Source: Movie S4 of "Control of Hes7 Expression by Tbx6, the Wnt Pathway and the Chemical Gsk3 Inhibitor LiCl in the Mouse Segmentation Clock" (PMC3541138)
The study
The authors examine which transcription factors and signalling pathways control Hes7, a segmentation clock gene expressed in the presomitic mesoderm (PSM), the tissue from which somites form. They use promoter reporters, transgenic mouse embryos and chemicals related to the Wnt pathway.

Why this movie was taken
It is one of a set of timelapse recordings of E10.5 transgenic embryos carrying a Hes7 promoter luciferase reporter, made with or without chemicals. Here the medium contains 40 mM LiCl, a Gsk3 inhibitor. The tail was cut off up to the second somite, placed in medium with 1 µM luciferin, and imaged soon after transfer to LiCl (37°C, 5% CO2, 85% O2). Brightness is bioluminescence and reports Hes7 promoter activity. There is one small greyscale panel, 52 by 70 pixels. The printed clock runs from 00:00 to 10:03, most likely hours:minutes, so about 5 min per frame over 121 frames. Scale and tissue orientation are not stated.

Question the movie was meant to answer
How does Hes7 promoter activity behave over time and along the tail in the presence of 40 mM LiCl?

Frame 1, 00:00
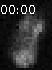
The presomitic mesoderm in this cut mouse tail is a field of cells that cycle Hes7 expression, about every two hours in the embryo and about every three hours in the untreated tail filmed for the same study. Hes7 protein represses its own promoter and is then rapidly degraded, so transcription can restart. In untreated tails, known from other work, neighbouring cells are kept in step by Notch signalling, and delays between them make expression sweep from the tail bud toward the anterior, where it stops as a somite forms. Wnt and FGF signals, strongest posteriorly, keep cells immature and support Hes7 expression. Here luciferase reports Hes7 promoter activity, with a short lag for making and losing the enzyme. LiCl inhibits Gsk3, which should stabilise β-catenin and raise Wnt output, though 40 mM may also have other effects or stress the tissue.

At the start the promoter is active but unevenly so: cells across one broad, rounded end glow, a smaller domain near the opposite end is also bright with a weaker patch beside it, and the tissue between is dimmer except for a strip along one flank. The rounded end resembles the tail bud of the untreated tail, where waves begin before running into the left and right arms of the presomitic mesoderm. It is therefore probably the tail bud, and the two far patches may be the anterior parts of those arms. One frame cannot separate cycling from steady expression, and LiCl has probably had little time to act.

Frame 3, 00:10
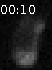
Across the tail, luciferase output drops by nearly half within ten minutes, and the drop is uneven. At the broad end, cells on the strip's side lose only about a seventh while those toward the opposite flank lose about half, so this end remains the strongest source. The bright domain near the opposite end loses roughly half its signal, and the weaker patch beside it falls to about a third. The strip along the flank also halves but still links the two active regions.

This is too fast for promoter shutdown alone, because existing luciferase mRNA and enzyme must decay first; in the study's tail silenced by 5 µM XAV939, the same reporter takes about 50 minutes to halve. Some cells may have already been leaving a Hes7 peak, but the sudden fall probably also reflects settling after transfer: changes in temperature, luciferin, oxygen or ATP, or fading afterglow from handling in light. Such settling is not inevitable, since the study's untreated tail and its other LiCl tails do not collapse in their first twenty minutes. Lithium or salt stress could contribute, though a β-catenin response through transcription would normally take longer.

No domain has clearly travelled, so nothing yet shows a wave. The weak signal beside the small domain at the start may therefore have been partly transient rather than Hes7 expression.

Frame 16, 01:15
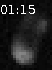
Hes7 promoter activity is being redistributed: cells at the broad end turn it up again while the strip along the first flank switches off. Until about 00:30 the broad end glows most on the strip's side. From 00:40 its signal spreads across toward the opposite flank, and by 01:15 that side is brighter and extends partway toward the other end. The strip has meanwhile faded almost to background.

Rise in one place and loss in another cannot be a shared change in luciferin or ATP, and it shows these cells can still express the reporter in LiCl. A new Hes7 cycle starting as the old one is repressed would fit, with the broad end probably tail bud or posterior PSM. Tilting of the explant could contribute to the sideways shift. β-catenin could also be boosting the promoter, but only an untreated tail could show that.

The small far domain stays in place and dims, as expected where an anterior wave arrests, though one rise does not prove oscillation.

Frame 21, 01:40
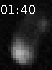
Cells at the broad end are still making luciferase faster than they lose it, so Hes7 promoter activity there keeps climbing. The signal rises steadily over these 25 minutes, by roughly a third at its brightest, and strengthens most on the second flank and on the side facing the small far domain, where it reaches further into the tissue between. The far domain stays in place and becomes a little narrower, and the tissue nearest it remains dim. The rise is therefore local, not a general gain in light output.

The advancing edge could be the start of a wave, with cells further along activating Hes7 later. It could equally be the same domain getting brighter, because its posterior part (if this is the tail bud end) has not switched off behind it. About an hour of rise since 00:40 is still within the rising half of a cycle, which takes one and a half to two hours in the study's untreated tail, but it would also fit a sustained β-catenin-driven increase. A coming fall, as Hes7 protein accumulates and represses the promoter, would favour cycling.

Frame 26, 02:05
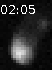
The cells at the broad end keep Hes7 promoter activity high enough for luciferase to go on accumulating, so the expected fall has not begun. Their signal climbs steadily to roughly a quarter above its 01:40 level. The strongest cells stay deep in the same domain, nearer the second flank, but the side facing the small far domain gains faster: its shoulder rises by a third and the dimmer tissue ahead by half. The far domain dims slightly, so the gain remains local.

The peak has not advanced and no cells behind it have clearly switched off, so this is not a travelling pulse. The leading edge is advancing, however, and tissue ahead is gaining proportionally more than the core, as expected if cells further along activate Hes7 later.

The rise has lasted about 85 minutes since 00:40, not yet unusual beside the one and a half to two hours seen in the untreated tail. Stabilised β-catenin could still be prolonging transcription, or lithium could be slowing the clock. Reporter lag also matters, because luciferase can keep accumulating after Hes7 protein has begun to repress the promoter, so a delayed peak is possible.

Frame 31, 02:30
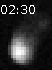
The cells at the broad end are still accumulating luciferase, so Hes7 promoter activity there stays high and repression has not yet won. Their signal climbs gradually, mostly after 02:15. The strongest core widens and its centre reaches the display limit, so a plateau at the very centre could now be hidden. The peak stays within the same domain, but the side facing the small far domain and the second flank gain about twice as fast as the core, and the leading edge creeps further into the tissue between. Nothing is lost behind, so activity is spreading forward without clearing from its source.

The small far domain stays where it was, faint and only slightly dimmer. Its cells are probably losing leftover luciferase after shutting the promoter off, as expected in anterior tissue leaving the clock.

The rise has now lasted about 110 minutes, close to the longest rise in the study's untreated tail, about two hours. Duration alone therefore does not yet show a slowed clock or sustained β-catenin drive. In other work, mouse PSM with stabilised β-catenin still oscillates with an unchanged period (PMC2686089), so high Wnt output need not abolish cycling.

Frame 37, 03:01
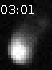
The cells at the broad end keep adding luciferase, so Hes7 promoter activity there has still not given way to repression. Their brightest core widens steadily and by about 02:50 much of it is at the display limit, so a plateau or small dip at its centre would now be hidden; the dimmer cells around it, which can still be read, are mostly brighter.

The gain is lopsided. Cells along the second flank rise by nearly half and those in the tissue facing the small far domain by up to two fifths, while the outer edge of the broad end gains little. Scattered light from the core should spread more evenly, so these cells are probably raising Hes7 expression too. The leading edge goes on creeping forward, as it has since about 01:15, but no cells behind have switched off, so activity is spreading without yet forming a travelling pulse.

The far domain stays put, barely above background. With the rise now near 140 minutes, it has outlasted the rises of the untreated tail, up to about two hours; sustained β-catenin drive or a slowed clock are both possible.

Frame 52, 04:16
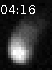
Cells in the tissue between the two domains are switching on Hes7 in sequence, away from the broad end, while the broad end itself has stopped gaining. The front that has crept forward since about 01:15 now crosses this tissue: the patch nearer the far domain brightens by about three quarters over these 75 minutes, and by 04:16 it is broad, dim and close to the far domain. Over the same period cells on the facing side of the bright core dim by about a tenth and the saturated core shrinks, so scattered light cannot explain the patch.

The slight loss behind and gain ahead favour a slow wave, probably sweeping anteriorly from a tail bud at the broad end, although its rear has barely cleared. In the dimming cells, Hes7 repression is probably catching up. The tail's total output is nearly level, so activity is being redistributed rather than added.

The core itself remains near the display limit, with only flicker-sized dips, so its cells may be cycling weakly or holding expression high, perhaps through β-catenin. The far domain is no longer distinct, consistent with its cells having left the clock, though the approaching signal also makes it harder to pick out.

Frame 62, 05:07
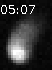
Cells in the tissue between the two original domains are still building up luciferase, so Hes7 promoter activity there is strengthening. The patch brightens modestly, by about a sixth and most clearly after 04:40, and fills in at its anterior margin, which gains about two fifths. Its leading edge still advances, but by much less than before, and the former far domain shows no separate activity. The front is therefore slowing, perhaps where cells are leaving the clock, as waves slow anteriorly in untreated tails.

The broad end gives up little overall. Its signal shifts sideways: cells beside the core on the first flank lose about a quarter while the second flank gains slightly, and both edges of the glow move the same way, so a small sway or tilt is the simplest cause. Its core stays near the display limit, which could hide a shallow dip but not a deep trough.

About two hours after the rise ended, no clear fall has followed. In the study's untreated tail a fall begins as soon as a peak has passed and is complete in about one and a half hours, though it can be shallow. My slow-wave reading thus needs qualifying: expression has spread anteriorly without clearing behind, consistent with sustained β-catenin drive or weakened repression.

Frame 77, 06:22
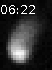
Hes7 promoter activity has settled into a nearly fixed gradient, strongest in the presumed tail bud and falling smoothly toward the anterior. Over 75 minutes, cells between the core and the anterior patch gain a little signal, while the core's brightest area shrinks slightly, mainly after about 05:57, and its outermost edge dims. The anterior margin fills in a little until about 05:40, then holds, and no second wave appears. The sideways shift of the previous hour reverses after about 05:27, with the first flank regaining signal as the second loses it, again more like sway than new activation.

The flatness is informative, though less so than it first looks: the untreated tail cycles about every three hours, so these 75 minutes cover less than half a cycle. Total output, however, has been level since about 03:10, a full untreated cycle, and the unsaturated tissue behind the patch has varied by only about a tenth. Luciferase must still be replaced as it decays, so the cells remain alive and transcribing. Sustained drive through stabilised β-catenin, with Hes7 protein only partly repressing its promoter, would fit. Alternatively, individual cells may still cycle but have lost synchrony, averaging to a steady glow that these coarse pixels cannot resolve. The core's small decline could begin a very slow fall, or reflect mild stress in LiCl.

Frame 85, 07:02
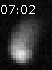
Hes7 promoter output is now slipping, so luciferase is being lost slightly faster than it is replaced. The presumed tail bud's bright area shrinks through these 40 minutes and, by 07:02, has dropped below the display limit, making its decline of about a tenth readable. The shoulder on the facing side loses a little more and the anterior margin falls by about a sixth, while the anterior patch loses less than a tenth. Because both ends fade, a shared cause such as falling luciferin, ATP or cell health cannot be excluded.

The fall is shallow, so these cells have probably reduced transcription rather than shut it off; the domain still glows strongly. Hes7 repression may be slowly catching up, or prolonged lithium exposure may be weakening expression. The largest change is sideways: the second flank dims by about a third while cells beside the core on the first flank brighten by over a quarter. Both edges of the glow move the same way, so a small sway or tilt is more likely than new activation, although a weak local cycle on the first flank cannot be ruled out. No second wave crosses the tail.

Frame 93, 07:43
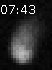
The loss of Hes7 promoter activity deepens throughout the tail, and no group of cells is clearly taking over. The core loses roughly a fifth of its signal over these 40 minutes, in a gradual slide, and is now well below the display limit. The shoulder on its facing side and the faint anterior margin fall by a similar fraction, while the anterior patch dims less, though detectably.

With the decline spread through the tail, a shared cause such as falling luciferin, ATP or cell health in 40 mM LiCl remains hard to exclude. Hes7 repression catching up is also possible: falls in the cycling untreated tail are about as gradual as this, so the slope alone cannot decide, and only a later recovery would show a cycle. The reporter itself is short-lived, halving in about 50 minutes in the study's tail silenced by XAV939, so a fall this shallow means many cells are still transcribing.

The glow beside the core on the first flank persists while the opposite edge retreats, again more like drift or tilt than new activation. The front does not advance and no second wave appears.

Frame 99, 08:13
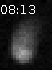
The tail's cells are losing Hes7 promoter activity together, with no region clearly leading the fall. Over these 30 minutes the core dims by roughly a sixth, gradually and with some flicker. Its facing shoulder falls by about a fifth and the anterior patch by about a sixth, while the front does not advance. The posterior-to-anterior gradient therefore roughly keeps its shape as its height shrinks.

A fall in proportion everywhere fits poorly with a clock wave, which should lower one region while another holds or rises. A shared decline in ATP, oxygen supply or cell health in 40 mM LiCl looks likely, although slow repression of the promoter throughout the tissue could look the same. Simple exhaustion of luciferin is less likely if conditions matched, because the study's untreated tail stays bright for fifteen hours. The pace, a halving in about two hours if it continued, is much slower than the roughly 50 minutes seen when the promoter is silenced, so transcription is continuing. No new activation or second wave appears.

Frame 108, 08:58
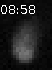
Hes7 promoter output keeps sliding across the whole tail, and the presumed tail bud now loses a little more than the rest. Over these 45 minutes its core falls by roughly a third and its brightest cells barely stand out from their neighbours. The facing shoulder loses a similar fraction, the anterior patch only about a sixth, and the faint margin along one anterior flank thins. The gradient is therefore flattening as well as shrinking.

A shared loss of ATP or cell health in 40 mM LiCl could explain the general decline, while the extra posterior loss suggests weakening promoter drive there, perhaps through slow Hes7 repression or fading posterior Wnt/FGF support. Uneven stress, or poorer oxygen supply to thick tail bud tissue, could produce the same pattern.

The fall has now run for more than two and a half hours, longer than the falling half of a cycle in the untreated tail, and no cells activate in turn. After about nine hours, the tail shows no repeated waves, whereas the untreated tail passes a wave about every three hours.

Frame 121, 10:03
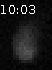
Hes7 promoter output keeps running down throughout the tail, still without a new cycle. Over these 65 minutes the presumed tail bud loses roughly a third of its signal, somewhat more slowly than before 08:58. The anterior patch dims by a similar or slightly smaller fraction, and the faint anterior margin almost disappears. The tail bud remains the strongest source, so a shallow gradient survives. Since the reporter halves in about 50 minutes when the promoter is silenced in the study's XAV939 tail, some cells here are probably still transcribing, but falling ATP or cell health in 40 mM LiCl could account for much of the decline.

Over ten hours, this tail shows one prolonged rise, one slow anterior spread that stalls, a plateau and a gradual loss, rather than the repeated waves, about three hours apart, of the study's untreated tail. Gsk3 inhibition may have sustained expression through β-catenin and weakened or desynchronised cycling. Yet the study's other tail in 40 mM LiCl still passes waves, roughly every three and a half hours, so the missing cycles here may reflect this explant's health as much as the drug's usual effect. Unresolved cycling in single cells remains possible; more tails and a salt-matched control would be needed.

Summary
In the presomitic mesoderm, Hes7 represses its own promoter and is then degraded, giving cycles that sweep anteriorly, about two hours long in the embryo and about three in the study's untreated cultured tail; luciferase reports this with some lag. In this LiCl-treated tail, output first fell by nearly half within ten minutes, probably in part from settling after transfer. From about 00:40, cells at the broad end, presumed tail bud, raised promoter activity for over two hours, with much of the core at the display limit by 02:50, while a small far domain faded in place. From about 01:15 a front crept anteriorly through the tissue between; it slowed after 04:16 and stalled by about 05:40, without the tail bud switching off. Total output stayed level from about 03:10 to 06:20. It then slid down throughout the tail, halving in about two hours and leaving a weak, shallow gradient at 10:03. Sustained β-catenin drive could explain the rise and plateau, with Hes7 repression incomplete or cells out of step. Falling ATP or cell health could explain much of the late loss.

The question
The movie answers this partly. It shows clearly how tissue-level output behaves: there are no repeated waves, but one long rise (00:40 to about 03:10), one slow, incomplete anterior spread (about 01:15 to 05:40), a plateau and a gradual decline (about 06:20 to 10:03). Activity stays strongest at the presumed tail bud; compare 02:05, 04:16, 07:43 and 10:03. Saturation could hide shallow core oscillations at the plateau, which matters because dips in the untreated tail can be shallow; the unsaturated tissue shows no clear ones beyond a sideways sway. The study's untreated tail cycles about every three hours and stays bright for fifteen, so neither the flat plateau nor the late loss is simply what this culture does. However, the other tail in 40 mM LiCl still passes waves, roughly every three and a half hours, so the missing cycles here are not a constant effect of this dose. The movie cannot show whether single cells still cycle, or whether Gsk3 inhibition is the cause. Without a salt-matched control, toxicity stays open, and the tail bud is identified only by its likeness to the other tails.

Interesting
1. The anterior spread stalled and its margin stayed almost fixed from about 05:00 to 07:00. This could mark where cells lose competence to express Hes7, perhaps a Wnt/FGF boundary. I am fairly sure of the stall, unsure of the cause. Staining matched tails for Mesp2, Tbx6 and nuclear β-catenin would test it.

2. Two tails in the same 40 mM LiCl diverged: one still passes waves, while this one holds a plateau and then fades. Lithium may sit near a threshold where cycling is lost, or this explant may have been damaged, as its early loss of signal hints. I am fairly sure of the difference, unsure of the cause. Several tails per dose, NaCl-matched controls and a viability marker would help.

3. Early activity shifted between flanks: the strip along one flank faded by 01:15 while the broad end brightened toward the other. The two sides of the presomitic mesoderm could be out of phase, or dorsal and ventral tissues could differ. I am sure of the shift, but tilt remains possible. Three-dimensional reporter imaging with a constitutive second luciferase would separate these.

